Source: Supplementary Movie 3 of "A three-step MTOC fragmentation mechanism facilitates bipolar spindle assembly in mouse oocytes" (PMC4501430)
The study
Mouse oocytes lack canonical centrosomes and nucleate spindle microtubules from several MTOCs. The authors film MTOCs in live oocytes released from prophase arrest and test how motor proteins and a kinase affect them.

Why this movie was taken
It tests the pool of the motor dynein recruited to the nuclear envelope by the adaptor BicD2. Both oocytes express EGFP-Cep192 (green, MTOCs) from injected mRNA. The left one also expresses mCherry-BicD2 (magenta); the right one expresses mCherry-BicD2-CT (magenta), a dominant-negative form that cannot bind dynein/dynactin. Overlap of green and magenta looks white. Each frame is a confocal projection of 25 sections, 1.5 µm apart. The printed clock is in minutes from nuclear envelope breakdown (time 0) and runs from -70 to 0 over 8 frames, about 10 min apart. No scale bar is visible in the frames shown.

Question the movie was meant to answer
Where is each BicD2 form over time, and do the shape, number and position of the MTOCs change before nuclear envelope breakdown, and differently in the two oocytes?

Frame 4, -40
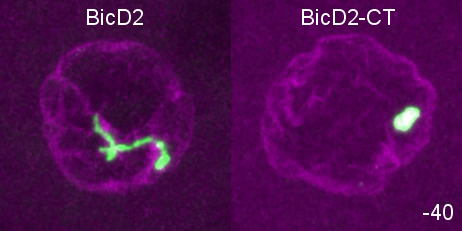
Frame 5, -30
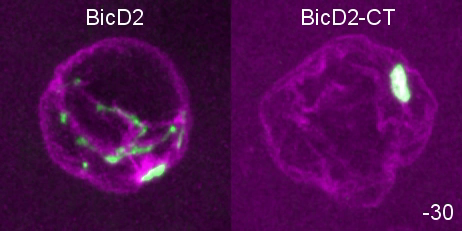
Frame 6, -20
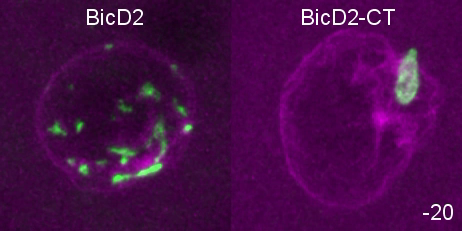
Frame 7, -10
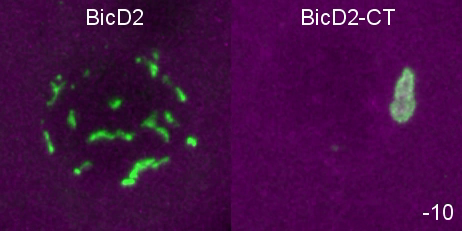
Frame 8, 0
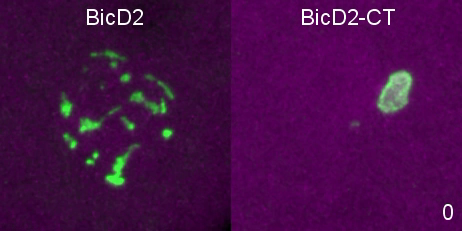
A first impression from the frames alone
MTOC loosens and develops a Cep192-bright edge without dispersing. Seen: the MTOC is a compact, near-saturated body through -30. At -20 it is abruptly larger, dimmer and mottled, and by 0 it is a broad oval with a brighter edge, still one mass. Its projected area more than doubles between -70 and 0. Inference: internal loosening of pericentriolar material and its dispersal over the envelope may be two separable steps, with BicD2-recruited dynein needed mainly for the second. The edge-bright pattern could mean Cep192 lies in a shell around a depleted core, an organisation not explained by the background. Known: active PLK1 is reported on mouse oocyte MTOCs shortly before breakdown, which makes it a candidate trigger. Flattening of a tilted body could mimic part of the expansion.

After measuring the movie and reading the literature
Spindle organiser loosens with a brighter Cep192 edge
In one mouse egg cell where the motor that pulls apart the spindle-organising body is blocked, that body still swells and loosens about 20 minutes before the nucleus breaks down and ends as one oval with a brighter edge; the paper already reports such loosening, while the edge is visible in its pictures but not discussed in the passages I found.

The first reader saw the large microtubule-organizing centre (MTOC) of the BicD2-CT oocyte loosen, grow and gain a brighter edge without dispersing. In this one oocyte the pixels bear it out. Projected area rises 2.3-fold from -70 to 0, mainly between -30 and -20, when mean brightness falls from 198 to 141 and saturated pixels vanish. It stays one main mass while the BicD2 oocyte's MTOCs break into 11-19 pieces. The edge exceeds the middle by 13, 20 and 23-25% at -20, -10 and 0, more than random mottle in a solid body usually gives, least securely at -20. Earlier frames are saturated, so this movie cannot show that the edge is new.

Two tests that would settle the structure, single sections and 3D volume, cannot be run on a compressed projection. Neither can PLK1 inhibition in this background.

The loosening repeats. With nocodazole (Movie 4) the MTOC about doubles in area and dims; with the PLK1 inhibitor added it never expands. A control with delayed fragmentation (Movie 7) also enlarges. The edge repeats less well. Under nocodazole it is absent at -20 to 0, appears from about +20, and passes the mottle test at every grain size in only 5 of 14 frames to +150. In Movie 7 it is never significant (0 of 13 frames). PLK1-inhibited MTOCs stay centre-peaked in 11 of 11 measured frames, so the measurement does not create an edge. In the paper's figures, bright-edged ovals or rings at breakdown are visible in other BicD2-CT and dynein-inhibited examples (Fig 3f,h), by eye only.

The reader's main inference, that loosening and dispersal are separable with PLK1 as trigger, is the paper's own conclusion, plotted in Fig 4h,i for 14 nocodazole and 11 nocodazole-plus-inhibitor oocytes. This very oocyte is Fig 2h. Active PLK1 is reported on MTOCs from 20 minutes before breakdown, in step with the movie. That PLK1 acts in the BicD2-CT oocyte remains inference.

The shell around a depleted core is one untested reading. A curved or folded plate fits as well: in Movie 7 the MTOC is an oval at one time and a narrow bar at others, though that may be true change of shape. The paper's model draws a filled body, and keyword searches found no passage on an edge. A limited literature search found none either.

Verdict: a real observation in one oocyte, whose main meaning is already published in the source. What is left is a modest, weakly repeated detail of how Cep192 is laid out in the loosened MTOC.

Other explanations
1. Tilt or flattening alone, constant volume, about 8% for the expansion. Against: 3D volume doubles under nocodazole; the jump comes with loss of saturation and mottling. For: 3D volume is not plotted for BicD2-CT, and the -10 to 0 change (major 58 to 50, minor 25 to 30 px) may be turning. 
2. Edge from saturation, sharpening or compression, about 5%. Against: no saturated pixel in frames 6-8; BI 2536 MTOCs stay centre-peaked (rim/core 0.61-0.84 in 11 of 11 measured frames), including one with a single saturated pixel (0.61). 
3. Chance mottle, about 3% at -10 and 0; more at -20 (p up to 0.022). 
4. Edge present before -20 but hidden by saturation: open here. In Movie 7, unsaturated, the MTOC is centre-peaked from -50 to 0 (0.59-0.73), and in Movie 4 at -10 and 0, unsaturated, 0.77 and 0.92. 
5. Peculiar to this oocyte or to its expression of EGFP-Cep192 or BicD2-CT, about 25% for the early timing of the edge. For: nocodazole and Movie 7 oocytes show no edge at -20 to 0. Against: bright-edged MTOCs at 0:00 in Fig 3f and 3h (by eye). Fluor identity is no help: Movie 4 is captioned EGFP-Cep192 but its figure legend says mCherry-Cep192.

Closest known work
Nearest: PMC4501430 (opened, source): same oocyte and same loosening; the edge is shown, not named in passages seen. Left as new: only the description of the edge. PMC4319955 (opened, excerpts): active PLK1 on MTOCs from 20 min before breakdown, matching the -20 step; no MTOC expansion or edge in the excerpts. PMC8102010 (opened, excerpts): AURKA activates PLK1 at MTOCs and is needed for fragmentation; STED of pericentrin and CEP215 at metaphase I. PMC6168266 (opened, excerpts): restates stretching and fragmentation, citing Luksza 2013, which my searches did not return. PMC5674873 (opened, keyword search): no hit for hollow, shell or ring shape. PMC9307276 (opened, excerpts): acentriolar clusters in RPE1 cells, often cylindrical, lacking CEP192.

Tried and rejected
My first claim that Movies 4 and 7 support the edge at the same stage: withdrawn. With the same null, Movie 4 nocodazole is 0.82, 0.77, 0.92 at -20, -10, 0 and only 5 of 14 later frames pass at all grain sizes; by 2:40 it is centre-peaked again (0.73); Movie 7 reaches only 1.03 (p 0.35-0.41) at +10. Movie 4 is decoded at 75 px per panel and the Movie 7 MTOC is small, so a thin edge could be missed, but this is not shown. Summed green as total Cep192: saturated early frames. Magenta on the MTOC as a second test: channels correlate 0.87-0.89 before -20, so bleed-through cannot be excluded. Movie 6 from -30 to 0: no MTOC in view. Movie 7 after frame 13 not measured.

